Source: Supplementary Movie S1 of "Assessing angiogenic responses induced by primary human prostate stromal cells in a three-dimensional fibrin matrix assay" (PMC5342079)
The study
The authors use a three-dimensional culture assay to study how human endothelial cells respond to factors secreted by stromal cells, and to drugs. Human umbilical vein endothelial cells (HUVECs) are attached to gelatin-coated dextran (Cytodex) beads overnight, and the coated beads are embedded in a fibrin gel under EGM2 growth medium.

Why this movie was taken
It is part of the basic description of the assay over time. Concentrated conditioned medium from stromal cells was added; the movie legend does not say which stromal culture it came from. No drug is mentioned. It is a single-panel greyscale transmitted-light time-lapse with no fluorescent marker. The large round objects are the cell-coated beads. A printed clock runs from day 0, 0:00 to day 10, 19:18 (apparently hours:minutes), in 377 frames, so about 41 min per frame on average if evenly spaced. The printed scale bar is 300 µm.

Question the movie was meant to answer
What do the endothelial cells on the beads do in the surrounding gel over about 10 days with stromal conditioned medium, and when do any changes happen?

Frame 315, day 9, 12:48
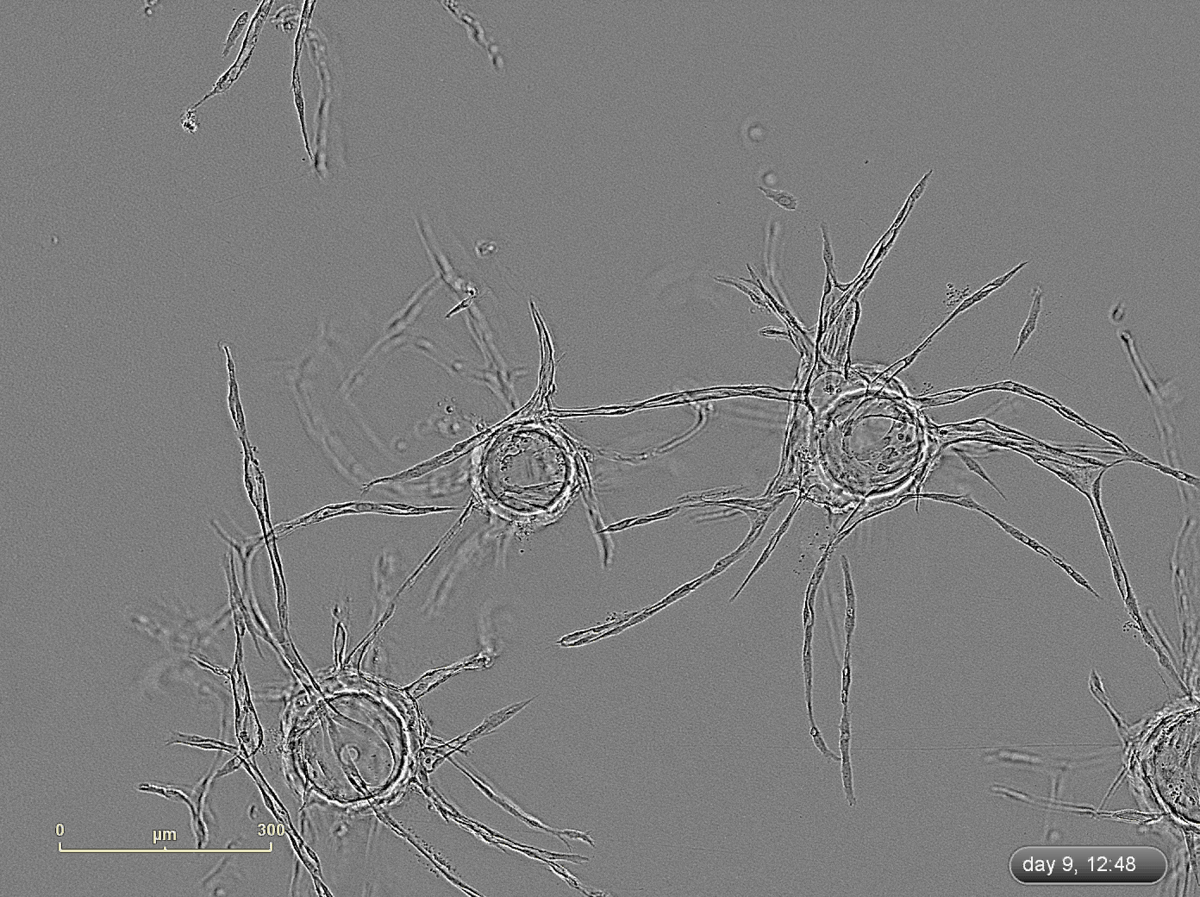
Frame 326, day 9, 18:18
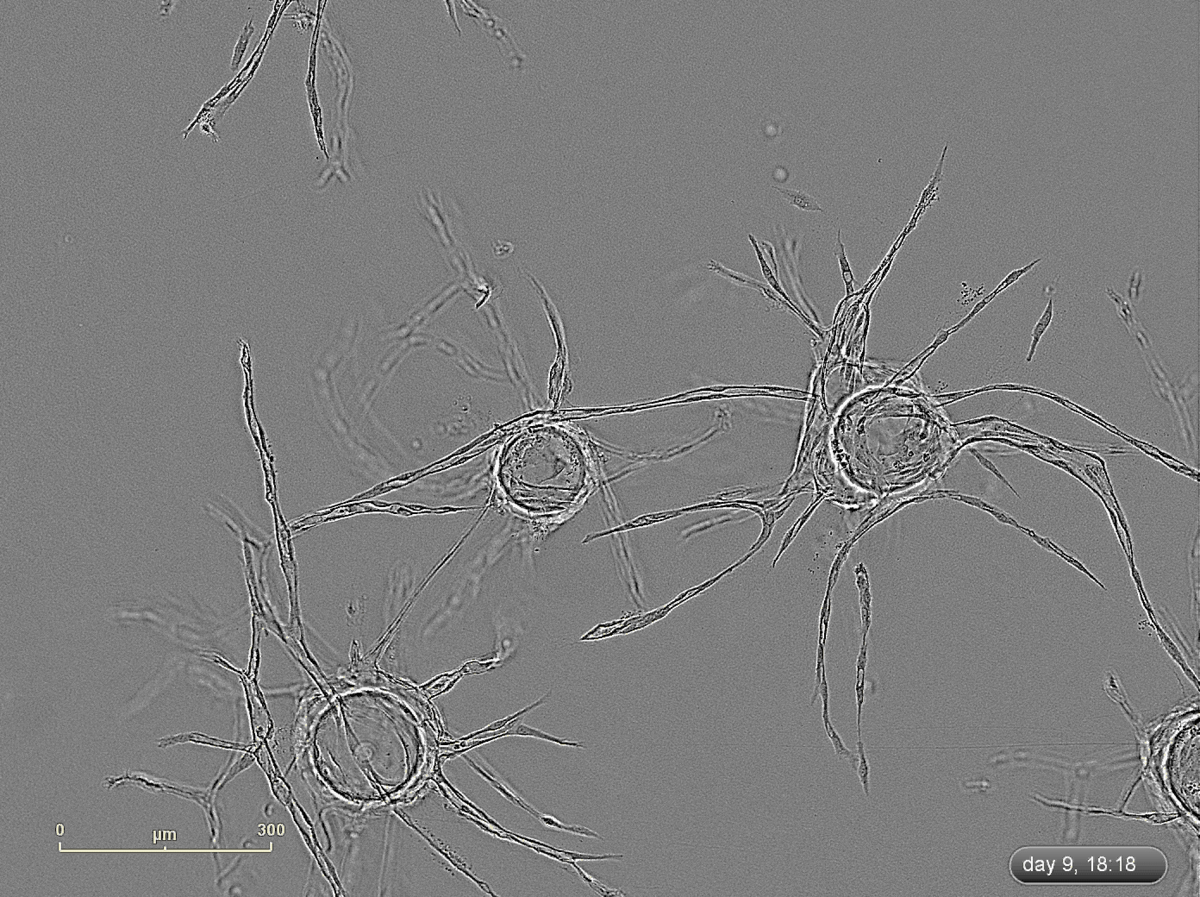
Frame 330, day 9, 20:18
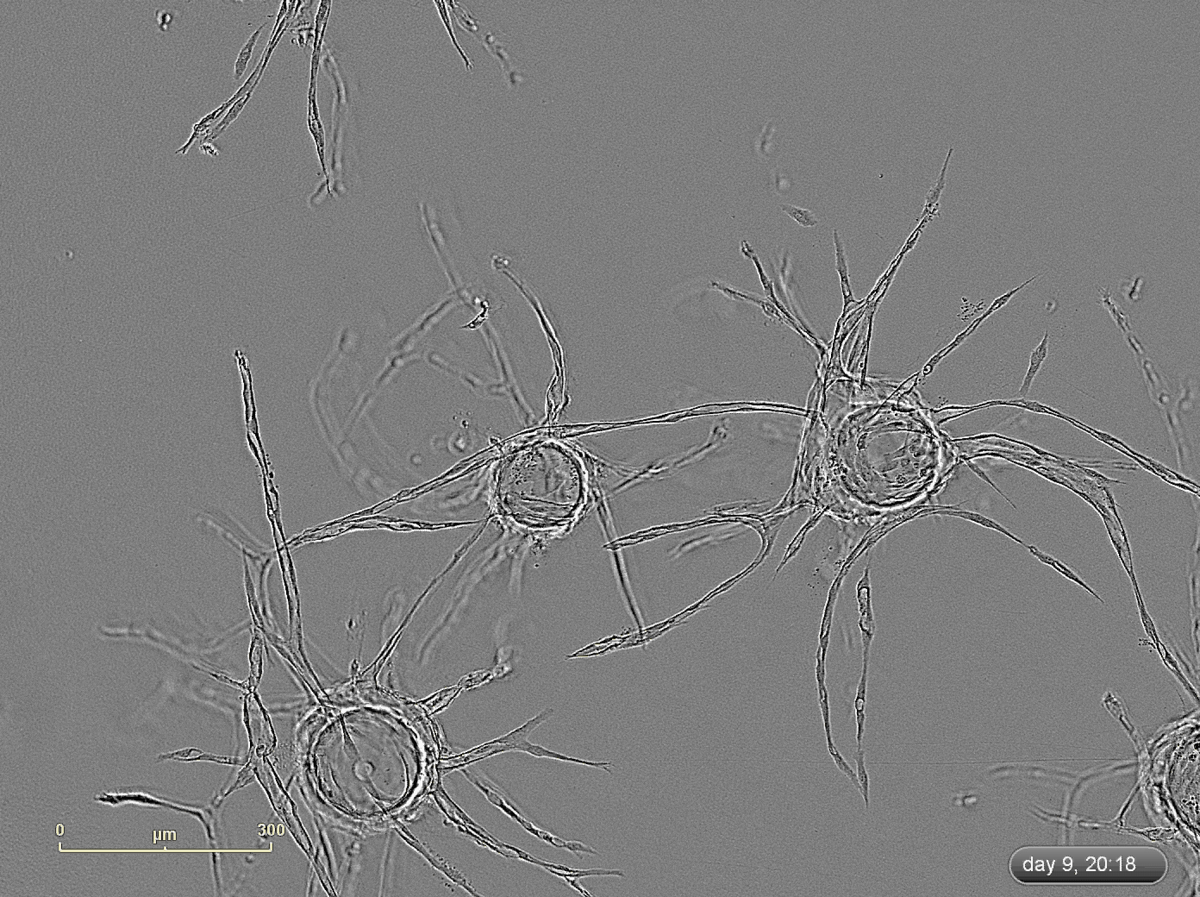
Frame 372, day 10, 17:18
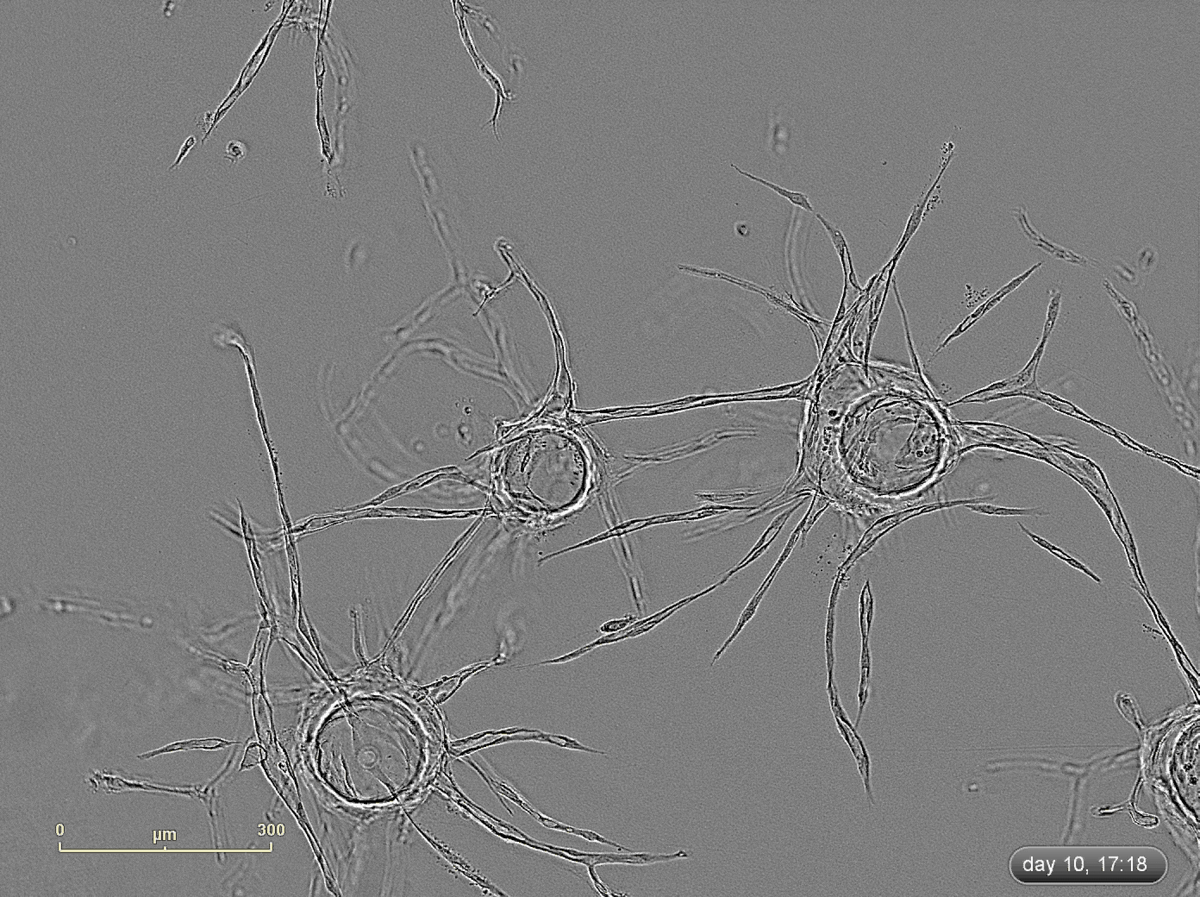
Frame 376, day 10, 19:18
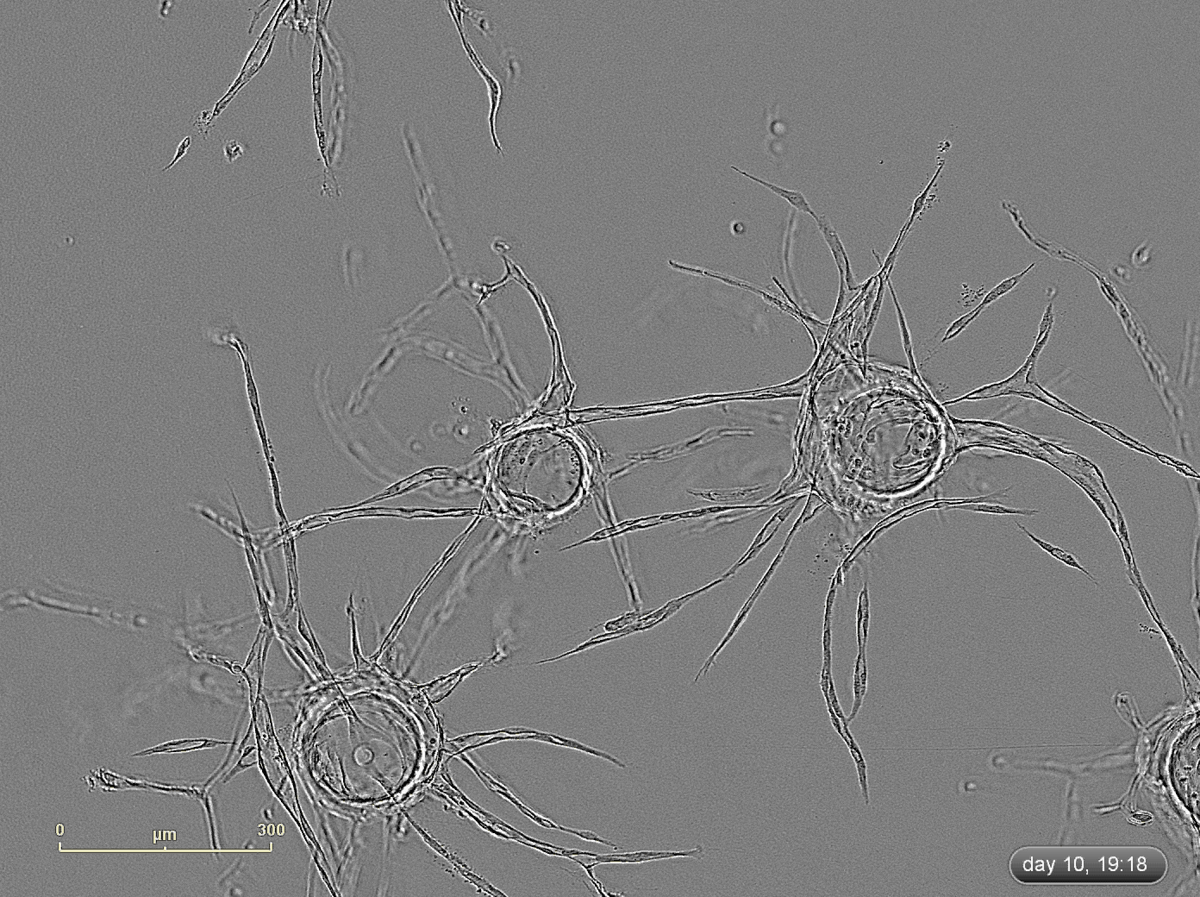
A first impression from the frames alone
A lost endothelial cell docks again at nearly the same branch point on the same sprout. Seen: at frame 290 (day 9, 0:18) a spindle hangs from the arched sprout as a side branch. From frame 301 to frame 343 it lies free in the gel. By frame 354 (day 10, 8:18) it is a side branch again with a webbed, triangular base. By eye, both branch points sit at almost the same offset from the bead, although the sprout offers a long flank for docking. The notes record loss and recapture but not the return to the same site. Known: endothelial cells clear fibrin by proteolysis and can follow existing paths. Inference: a cleared track, a thin invisible tether or leftover adhesion material may give the branch point a memory, so a lost branch could be restored rather than placed at random.

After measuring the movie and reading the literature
Dividing vessel cell detaches, its daughters rejoin the sprout
In two of two cases found, a blood-vessel cell at the end of a sprout let go just before dividing, and its two daughters later rejoined the same sprout along the same line through the gel.

Tests that could not be run come first. There is no independent movie (the second file is a duplicate), no label to see a track or tether, and no unbiased count of divisions. Cause and mechanism are therefore untested.

The re-docking is real, but who docks and why there both need correcting. The spindle was the old tip of an upper sprout, which became a side branch when another segment fused at frames 286-288. It was attached at 300 and free at 301, rounded at 302 and furrowed at 303; from 304 it re-spread as two apposed units. Its daughters, not the lost cell, came back. They nearly touched at 328-332 and withdrew, then made contact at 345, 22 h after loss and about 3-6 µm from the last attachment. The finished web is centred about 10 µm away, which weakens "the same branch point".

The match needs no branch-point memory. While free, the pair ranged over 52 µm along one line with 1.7 µm sideways spread, on nearly the mother's axis. Extending that axis in 40 free frames predicts contact at x = 1021.3±3.1 px; the loss point was 1022. A random-docking comparison would be misleading.

On re-check a detector for isolated rounded cells found a second complete case. A tip cell on another sprout of the same bead was attached at 180, free at 181, rounding at 182 and cleaving at 183; its daughters re-spread on the same axis and rejoined end to end by 204. Faint lines spanned the gap for hours. So release, division and in-line return occurred in 2 of 2 cells found. A third division (239-240) instead left a distal neighbour behind, repaired at about 297-300.

Counts against a general rule: of eight breaks examined, five had no division seen nearby and three were not repaired by the last frame viewed. A free cell dividing at 241-242 changed its tilt. No track was visible in the index gap.

A path opened or coated in the gel is the likeliest guide. The source paper shows collagen IV sleeves and regrowth along them after bevacizumab, and tumour cells make microtracks and divide along their long axis in collagen. A thin fibre, as on flat substrates, remains possible. None of the paper's five figures shows this event. I judge it a new case of a known kind. What is left as new is the pairing of release with the coming division, in two cells on one bead.

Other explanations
1. Branch-point memory on the sprout, 5%. For: return within 3-6 µm; small upward process at 343-344. Against: axis alone suffices; the web then shifts about 10 µm.
2. Continuous thin tether or retraction fibre, 12%. For: faint lines persist through mitosis in the second case; fibres guide daughters on flat substrates. Against: clear gap and 52 µm excursions in the index case. Cannot be excluded without a membrane label.
3. Chance docking, about 1%. Uniform docking over 220 px gives 4% within 4 px, but that null is unfair because the axis limits the choice.
4. Overlap in different planes, 2%. Against: webbed base, bend in the sprout, and an end-to-end rejoining in the second case. No z-stack.
5. Drift or splice: excluded by registration and by no repeats after frame 250 except the last frame.

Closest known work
Nearest opened: PMC5342079 (source). Same assay; regrowing tip cells follow old basement-membrane sleeves. Left as new: without drug, at single-cell scale, with division between loss and return.
PMC4872764 (opened): tumour cells in 3D collagen make microtracks and divide along their long axis. No sprout, loss or return.
PMC7614879 (opened): retraction fibres let daughters re-occupy the mother's footprint; mostly 2D epithelial cells.
PMC4610218 (opened, passages): zebrafish endothelial tip cells round to divide, daughters joined by a bridge; loss of the mother from the sprout not found in those passages.
PMC6863948 (opened, passages): after long inhibition empty sleeves are not reused; a counter-example.
PMC8257581 (abstract only): long-lived spatial memory guides migrating cells.

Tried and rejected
Registration by debris templates failed. Averaging showed no track in the index gap. A first mitosis search failed; a second, for isolated compact dark objects, recovered both known positives (242, 302) and one new one (183) among 20 of 24 candidates viewed, the rest mainly scale-bar text, debris and out-of-focus objects. It finds only isolated rounded cells, missed the division at 240, and so cannot give a base rate.
Breaks examined by eye, not a full census: 180, about 210, 239, 282, 300, about 260, about 330, about 350. Division within 2 frames: 3 of 8 (180, 239, 300). Rejoined in line: 5 of 8 (180, 210, 239, 282, 300). Not back by the last frame viewed: 3 of 8 (260, 330, 350). Axis is not always kept: the already-free cell that divided at 241-242 changed its tilt before joining its neighbour by 248.

